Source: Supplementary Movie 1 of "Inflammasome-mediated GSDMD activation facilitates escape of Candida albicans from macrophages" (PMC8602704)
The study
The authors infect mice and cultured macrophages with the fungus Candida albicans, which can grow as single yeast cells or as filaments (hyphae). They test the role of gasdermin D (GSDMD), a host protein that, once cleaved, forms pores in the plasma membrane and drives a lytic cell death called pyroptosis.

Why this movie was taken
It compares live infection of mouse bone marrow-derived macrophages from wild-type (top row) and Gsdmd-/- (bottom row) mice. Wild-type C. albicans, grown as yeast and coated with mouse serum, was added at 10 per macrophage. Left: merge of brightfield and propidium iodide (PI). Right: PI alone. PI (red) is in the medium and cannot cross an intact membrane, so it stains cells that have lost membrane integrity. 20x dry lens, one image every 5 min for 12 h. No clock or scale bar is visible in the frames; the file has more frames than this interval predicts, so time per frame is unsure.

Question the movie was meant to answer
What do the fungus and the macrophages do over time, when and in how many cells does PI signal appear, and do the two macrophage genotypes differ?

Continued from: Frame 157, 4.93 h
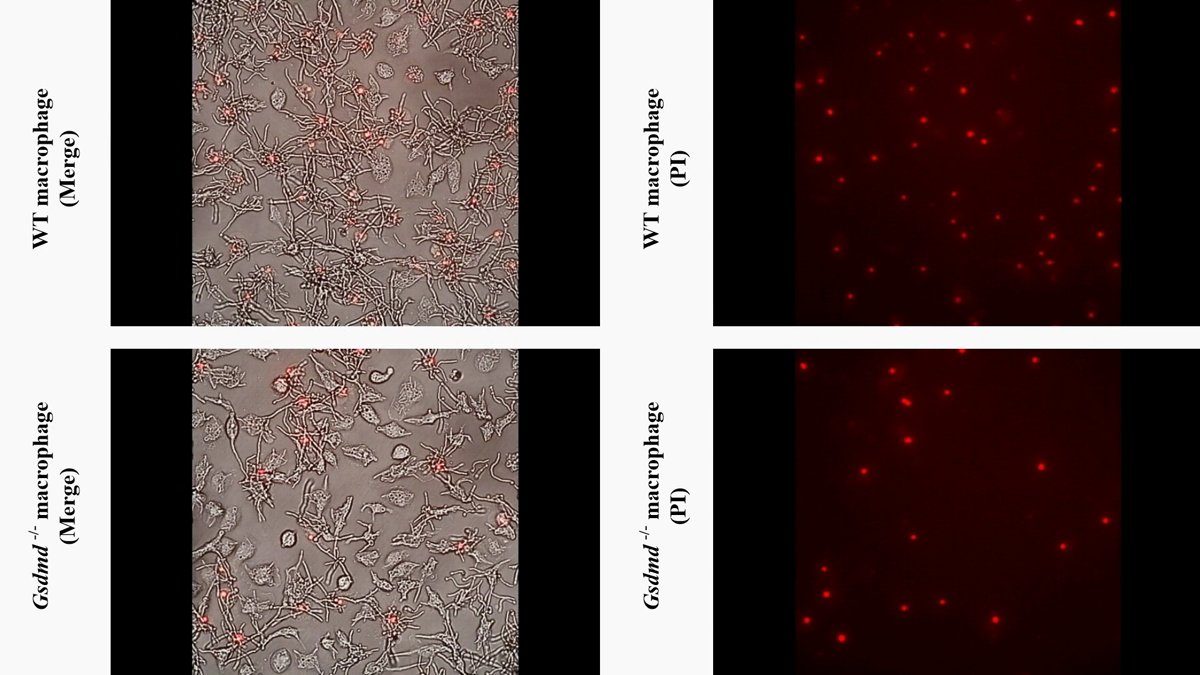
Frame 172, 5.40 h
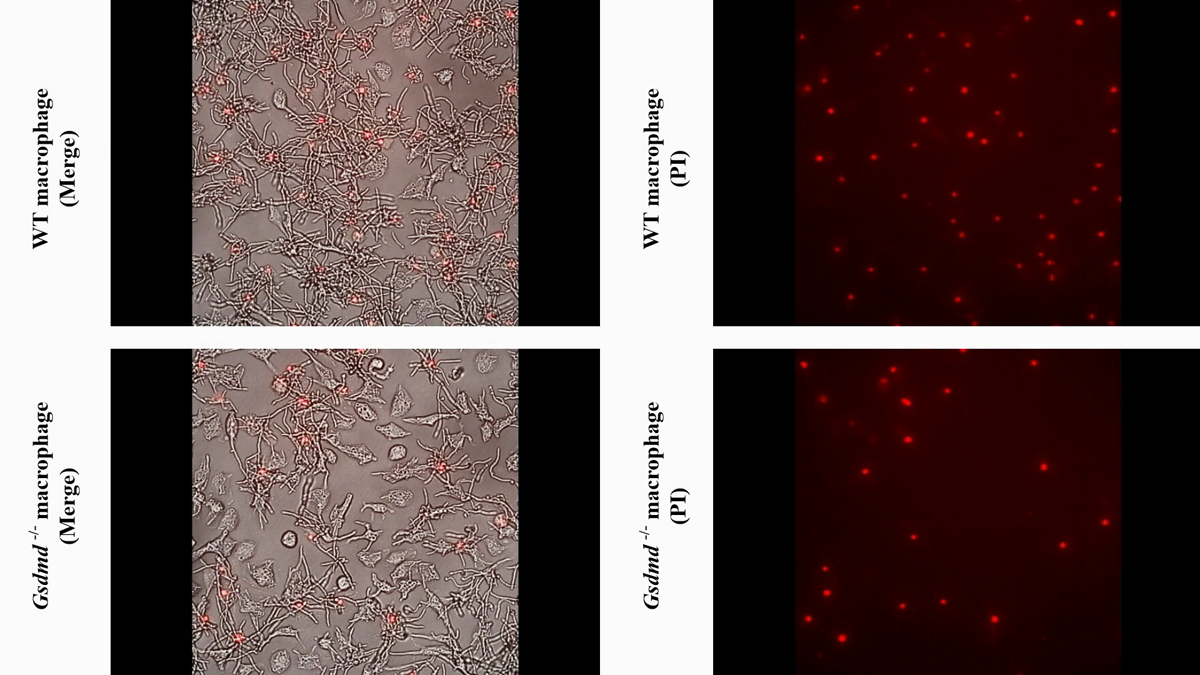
Macrophage lysis continues in both genotypes, again as separate cell-by-cell failures. Wild-type PI-positive cells rise from about 46 or 47 to just over 50. The diffuse PI right of upper centre at 4.93 h has resolved into compact spots, confirming those cells were leaking, and another cell in the lower-right hyphal tangle goes from haze to spot by about 5.2 h.

Gsdmd-/- cells rise from 19 to about 22. The rounded, fungus-studded macrophage at the upper left fills with haze and gains a compact spot by about 5.0 h, while haze persists in its body. A fungus-laden macrophage near the left edge becomes hazy at about 5.2 h and stays diffuse, as does a weaker one nearby. PI condensation is therefore slow in some knockout cells, possibly because their membrane damage is smaller or their nuclei are altered.

Several strongly rounded knockout macrophages still exclude PI, so rounding alone does not mean lysis. Other survivors keep reshaping. Hyphae thicken the meshwork, especially in wild-type, where they now obscure survivors and still confound the genotype gap.

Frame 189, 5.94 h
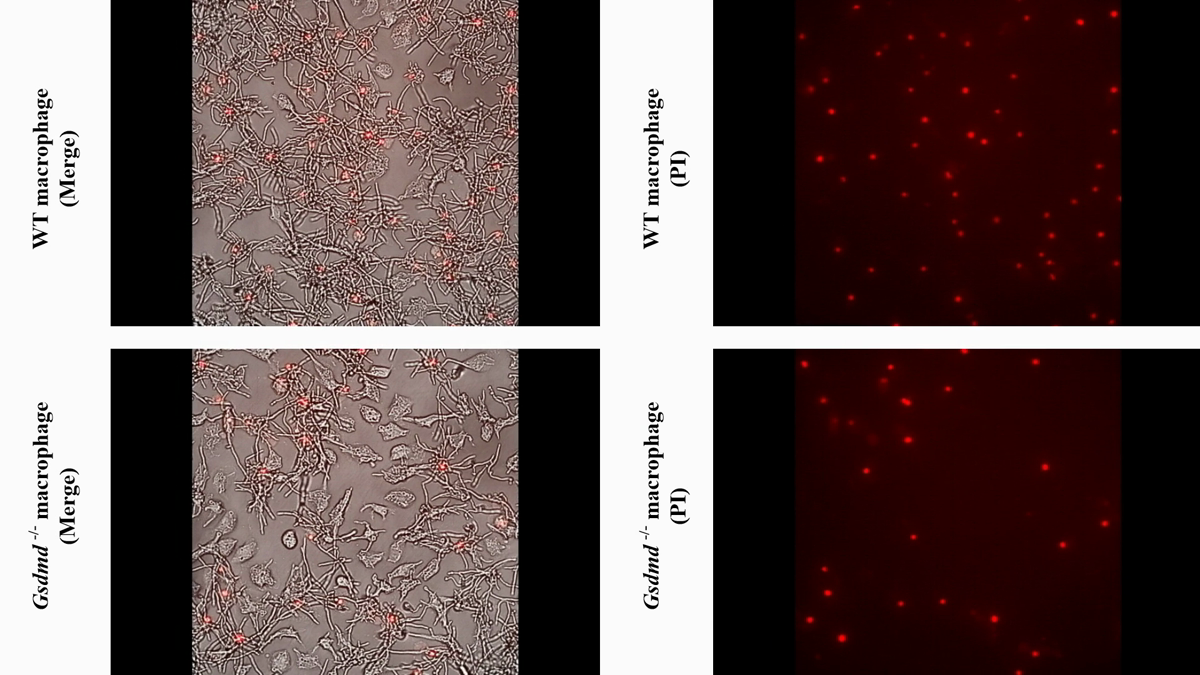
Lysis has nearly paused in wild-type while it continues in Gsdmd-/- macrophages, so the gap narrows slightly. Wild-type gains one clear PI-positive cell, just left of centre within the hyphal meshwork and still partly hazy, leaving the count at about 55. The knockout rises from about 22 to about 25: two signals appear near the lower edge among filaments, and diffuse PI beside the upper-left tangle strengthens and partly condenses. This weakens the idea that altered nuclei prevent condensation there; slow PI entry through limited, perhaps hyphal, damage is more likely.

Knockout survivors remain dynamic. The rounded macrophage above the centre that had failed to finish dividing flattens and spreads a ruffled edge by about 5.6 to 5.9 h, so a failed division did not commit it to lysis. The curved cell near the upper edge unrolls, then flattens by 5.94 h, also without clear PI entry. Rounding can therefore be reversible, probably through cytoskeletal remodelling, rather than a step towards lysis. The wild-type slowdown probably reflects fewer susceptible cells left, though dense hyphae hide the survivors.

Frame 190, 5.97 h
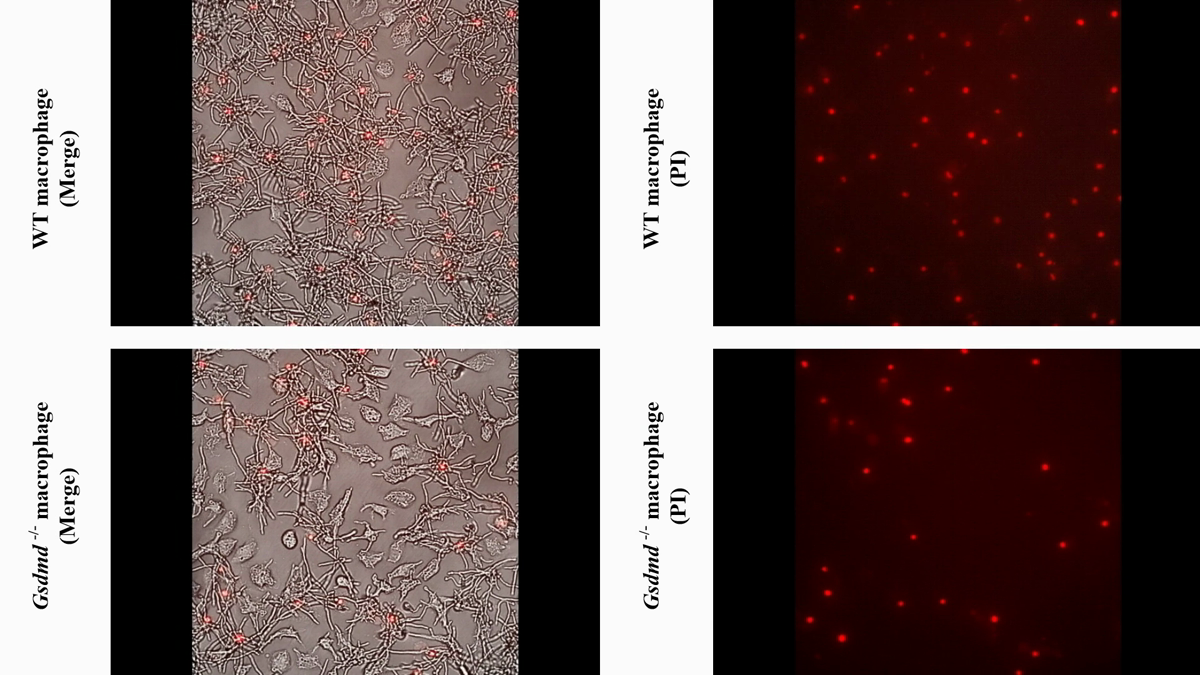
Wild-type macrophages show no clear new lysis over this very short step. PI-positive cells stay in the mid 50s, and those already stained keep their signal, so there is still no sign of membrane resealing. The newest positive cell, just left of centre in the meshwork, remains partly hazy, which probably means PI is still entering and settling on its DNA. A few very weak hazes among the lower hyphae are too close to background to count as leaking cells. The filaments and the few visible PI-excluding survivors shift only slightly, consistent with continued slow growth and motility rather than a new phase.

The Gsdmd-/- field matches the previous one down to cell edges, filaments and the diffuse PI near the upper-left tangle. Because its survivors were reshaping just before, this is a repeated image, so its steady count of about 25 neither supports nor weakens protection by GSDMD loss.

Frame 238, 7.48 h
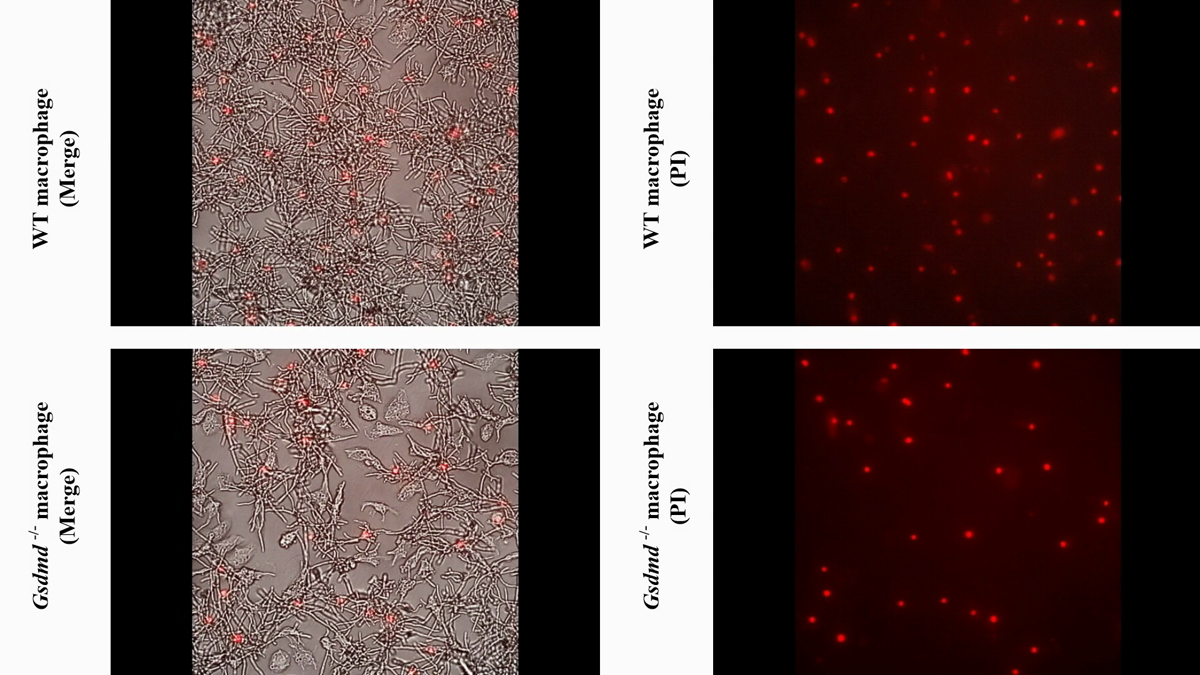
Lysis resumes in both genotypes, so the wild-type near-pause I noted at 5.94 h was another lull, not exhaustion of susceptible cells. Wild-type PI-positive cells rise from the mid 50s to about 66, including a broad signal right of centre from about 6.5 h and newcomers near the lower left after about 7.1 h.

Gsdmd-/- cells rise from about 25 to 30. Two near hyphae right of centre pass in succession from haze to compact spot within about 0.25 h each, so rapid membrane failure remains possible without GSDMD. Hyphae now thicken the knockout meshwork too, which favours fungal damage as a continuing cause.

One compact wild-type signal becomes broad and dim by 6.2 h and stays so; its nucleus is probably breaking up or being lifted out of focus by hyphae, rather than the membrane resealing.

Wild-type remains about twofold higher, but its nearly confluent hyphae hide survivors. Several spread knockout macrophages still exclude PI, so GSDMD loss seems to lower or delay lysis without preventing it.

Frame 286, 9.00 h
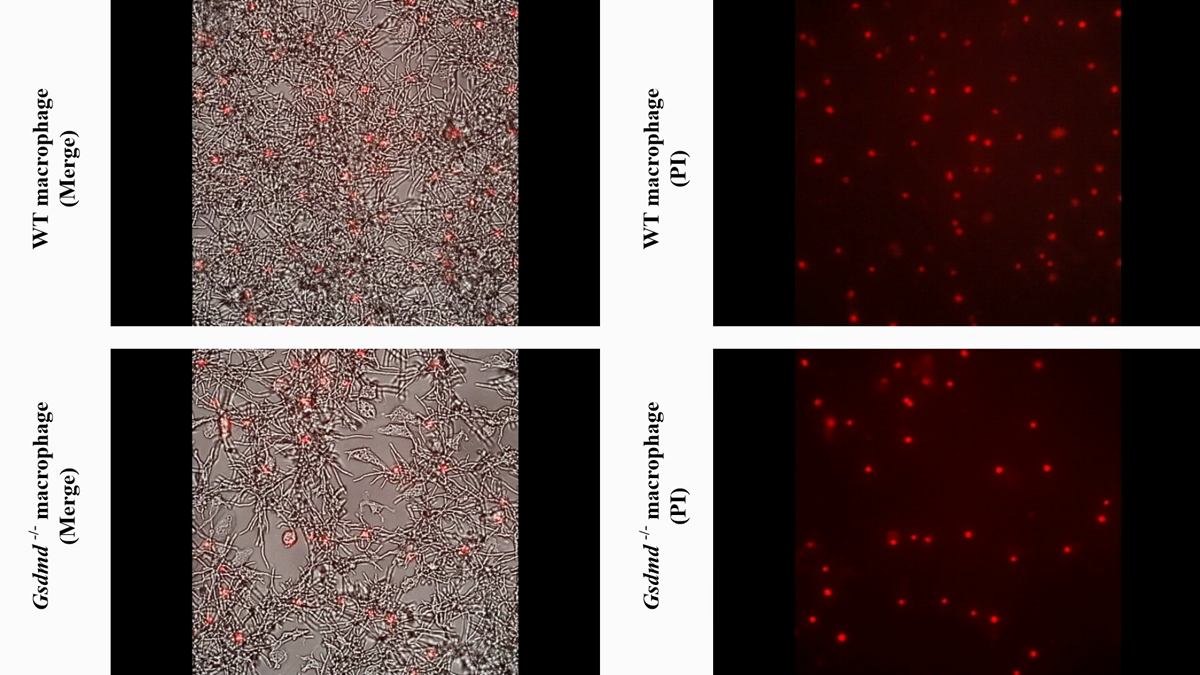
Lysis now advances mainly in the Gsdmd-/- population, while wild-type nears a plateau. Knockout PI-positive cells rise from about 30 to about 36, mostly after 8.24 h. A rounded macrophage left of centre, still excluding PI at 8.24 h, shows a bright spot within a haze by 8.49 h, as do smaller neighbours beside it among filaments. Its broad, round body remains visible afterwards, so its membrane has become leaky without GSDMD and without the cell immediately falling apart. Fungal damage is the likeliest cause, though another host pore, such as GSDME, cannot be excluded. Diffuse signals also develop in the thickening tangle near the upper edge by 9.00 h.

Wild-type gains only a few positives, reaching about 70, including a weak pair right of centre. Nearly confluent hyphae hide survivors and probably some dim nuclei, so this plateau may reflect few intact cells or limited visibility. The narrowing gap favours GSDMD loss delaying lysis more than preventing it, although several spread knockout macrophages still exclude PI.

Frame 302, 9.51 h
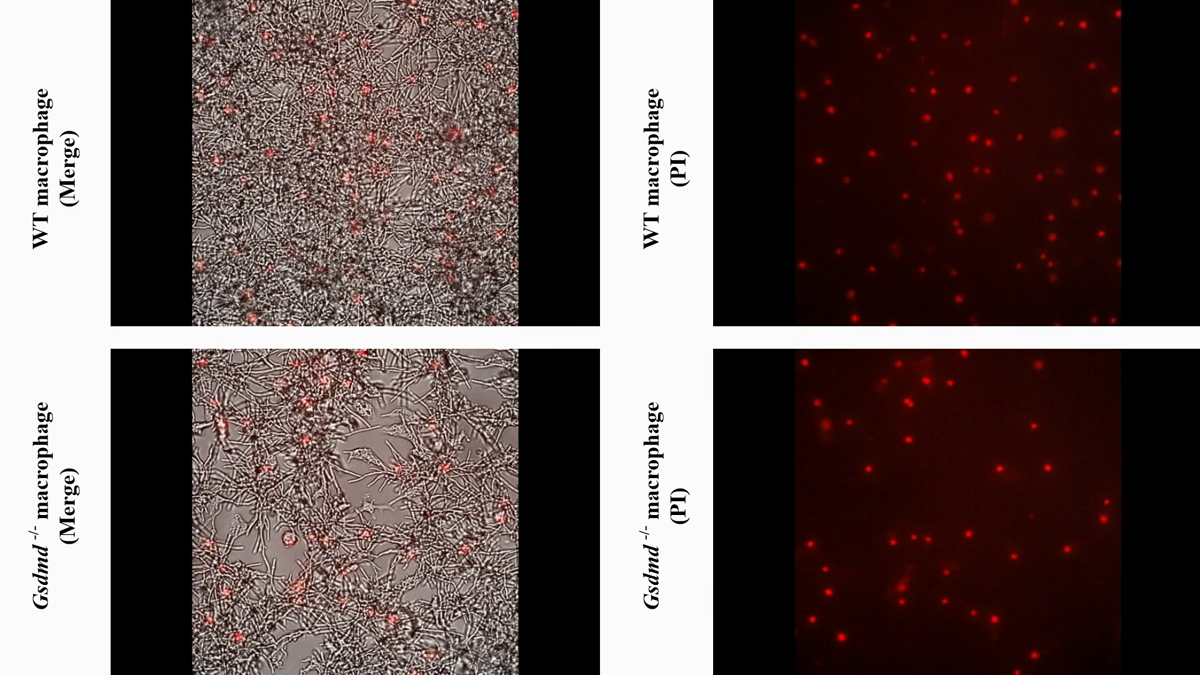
Lysis continues only in the Gsdmd-/- population, where PI-positive cells rise from about 36 to about 38, while wild-type stays near 70 with no convincing newcomer. One knockout cell among hyphae below the centre shows an elongated haze at 9.41 h, then by 9.51 h a compact spot with a diffuse tail. PI has probably reached its nucleus while still staining RNA in a stretched or torn cell body, as hyphal piercing might produce, though the tail could also be leaked material. A smaller signal nearby appears faintly at 9.35 h and sharpens.

In the upper tangle, diffuse PI gains a compact core by about 9.16 h, so the leaking I noted at 9.00 h progressed to nuclear staining. The round knockout macrophage left of centre remains a discrete body about an hour after turning PI-positive, so permeability and disintegration are separable here.

Hyphae keep extending into the knockout's open spaces, where spread survivors become harder to find, probably hidden as well as lost. This still favours delayed lysis driven by fungal damage.

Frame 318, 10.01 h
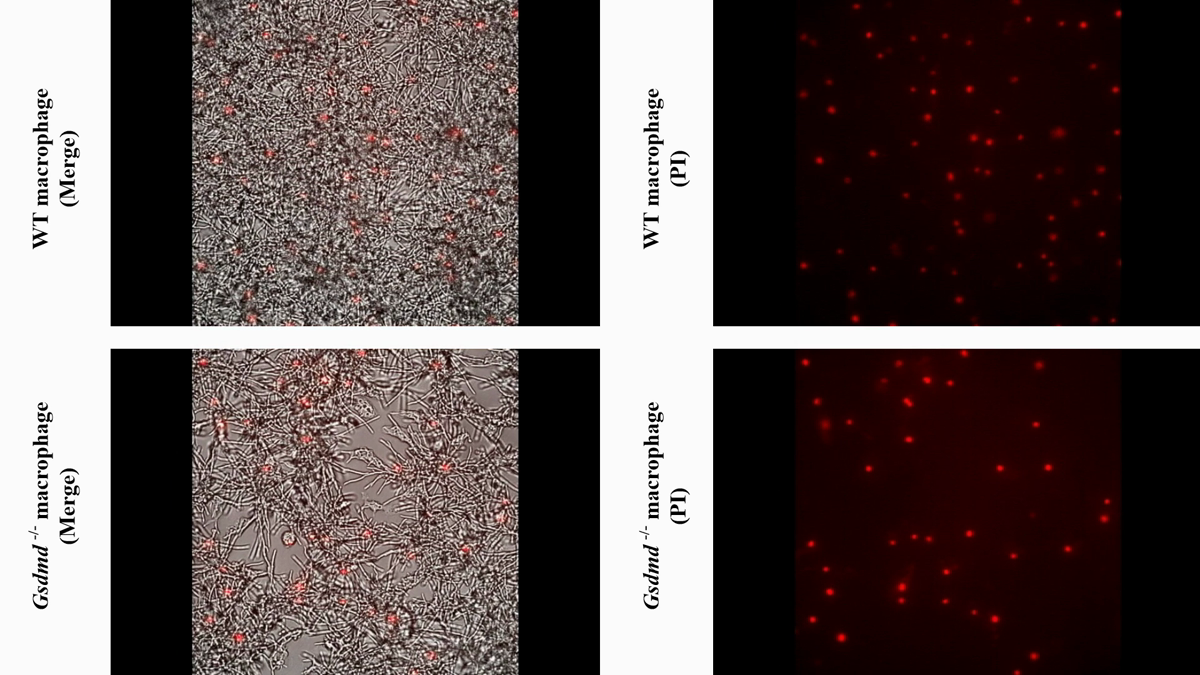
Hyphal growth continues while macrophage lysis pauses in both genotypes. I find no convincing new PI-positive cell: wild-type stays near 70 and Gsdmd-/- at about 38. Filaments advance into the knockout's remaining open spaces, especially left of centre and near the lower edge, and thicken further over the few wild-type gaps. Fungal growth alone therefore does not produce immediate new PI entry, perhaps because few intact macrophages remain within reach, or because hyphae hide them.

In the knockout cell below the centre, the diffuse tail fades by 10.01 h while its compact spot persists. Its cytoplasmic RNA or leaked contents have probably dispersed, leaving PI on nuclear DNA. The round macrophage left of centre still holds its shape, but its haze has gone and its nuclear spot has lost roughly a quarter of its strength over this interval while neighbouring spots hold, so its nucleic acids are probably starting to degrade or disperse. After repeated earlier lulls, this pause need not be a final plateau.

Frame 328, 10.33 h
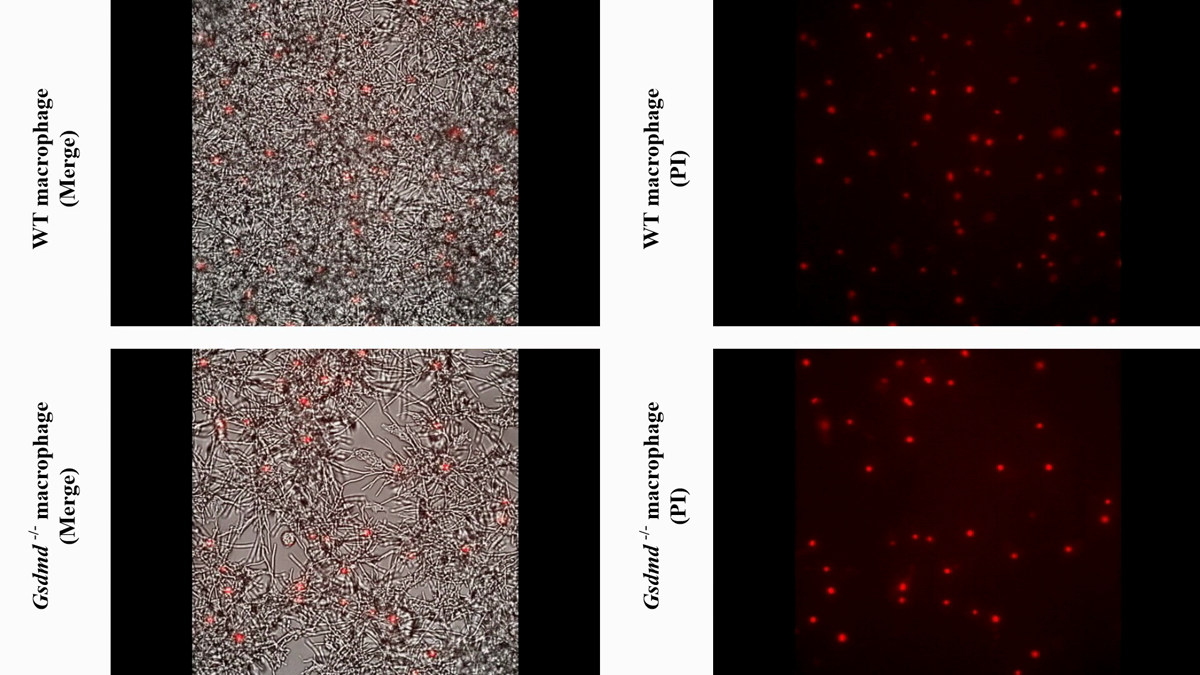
Hyphae keep growing while macrophage lysis remains paused in both genotypes. I find no convincing newcomer: wild-type PI-positive cells stay near 70 and Gsdmd-/- at about 38. Weak hazes in the wild-type meshwork vary no more than the background, so they do not count as new leaks.

In the knockout, filaments push further into the central clearing and narrow the gap at the lower edge. A few stained nuclei, such as one in the upper right, shift slightly relative to their neighbours, probably because growing hyphae drag the dead cells they are tangled with.

The round PI-positive knockout macrophage left of centre keeps its body, but its nuclear signal drops by about half while the spots beside it stay bright. Focus alone would not dim one nucleus selectively, so its DNA is probably being degraded or lost, long after its membrane failed.

The lengthening pause fits few accessible intact macrophages remaining, but dense hyphae could also conceal survivors, so the counts cannot show that killing is complete.

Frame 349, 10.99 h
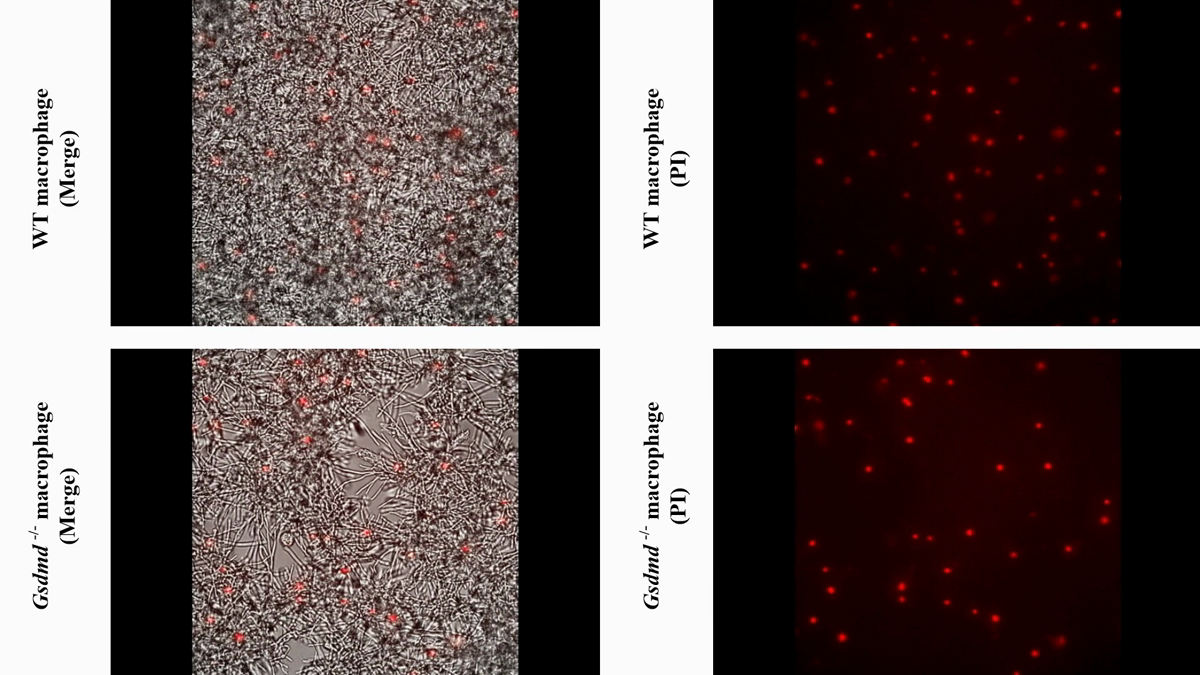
Macrophage lysis restarts on a small scale, ending the pause, while hyphae continue to fill the remaining space. In Gsdmd-/-, a broad, hazy PI signal appears at about 10.5 h in the tangle near the lower right and strengthens, and a small one appears at the left edge at about 10.8 h, bringing the count to about 40. The slow brightening of the haze fits a macrophage that has begun leaking, with PI still spread through its cytoplasm. Wild-type gains one spot in the dense meshwork right of lower centre at about 10.9 h, which becomes bright almost at once, so at least one intact macrophage was probably hidden there, and the plateau partly reflected limited visibility.

Knockout filaments steadily narrow the central clearing, the gap left of centre and the one at the lower edge. This supports hyphal damage as a GSDMD-independent killer, without proving it.

The round knockout body left of centre loses the last of its nuclear PI by about 10.5 h, although its outline remains; the nearest spots lie beside it. It had taken up PI for about two hours, so it is a dead remnant whose DNA has probably been degraded or dispersed, not a survivor.

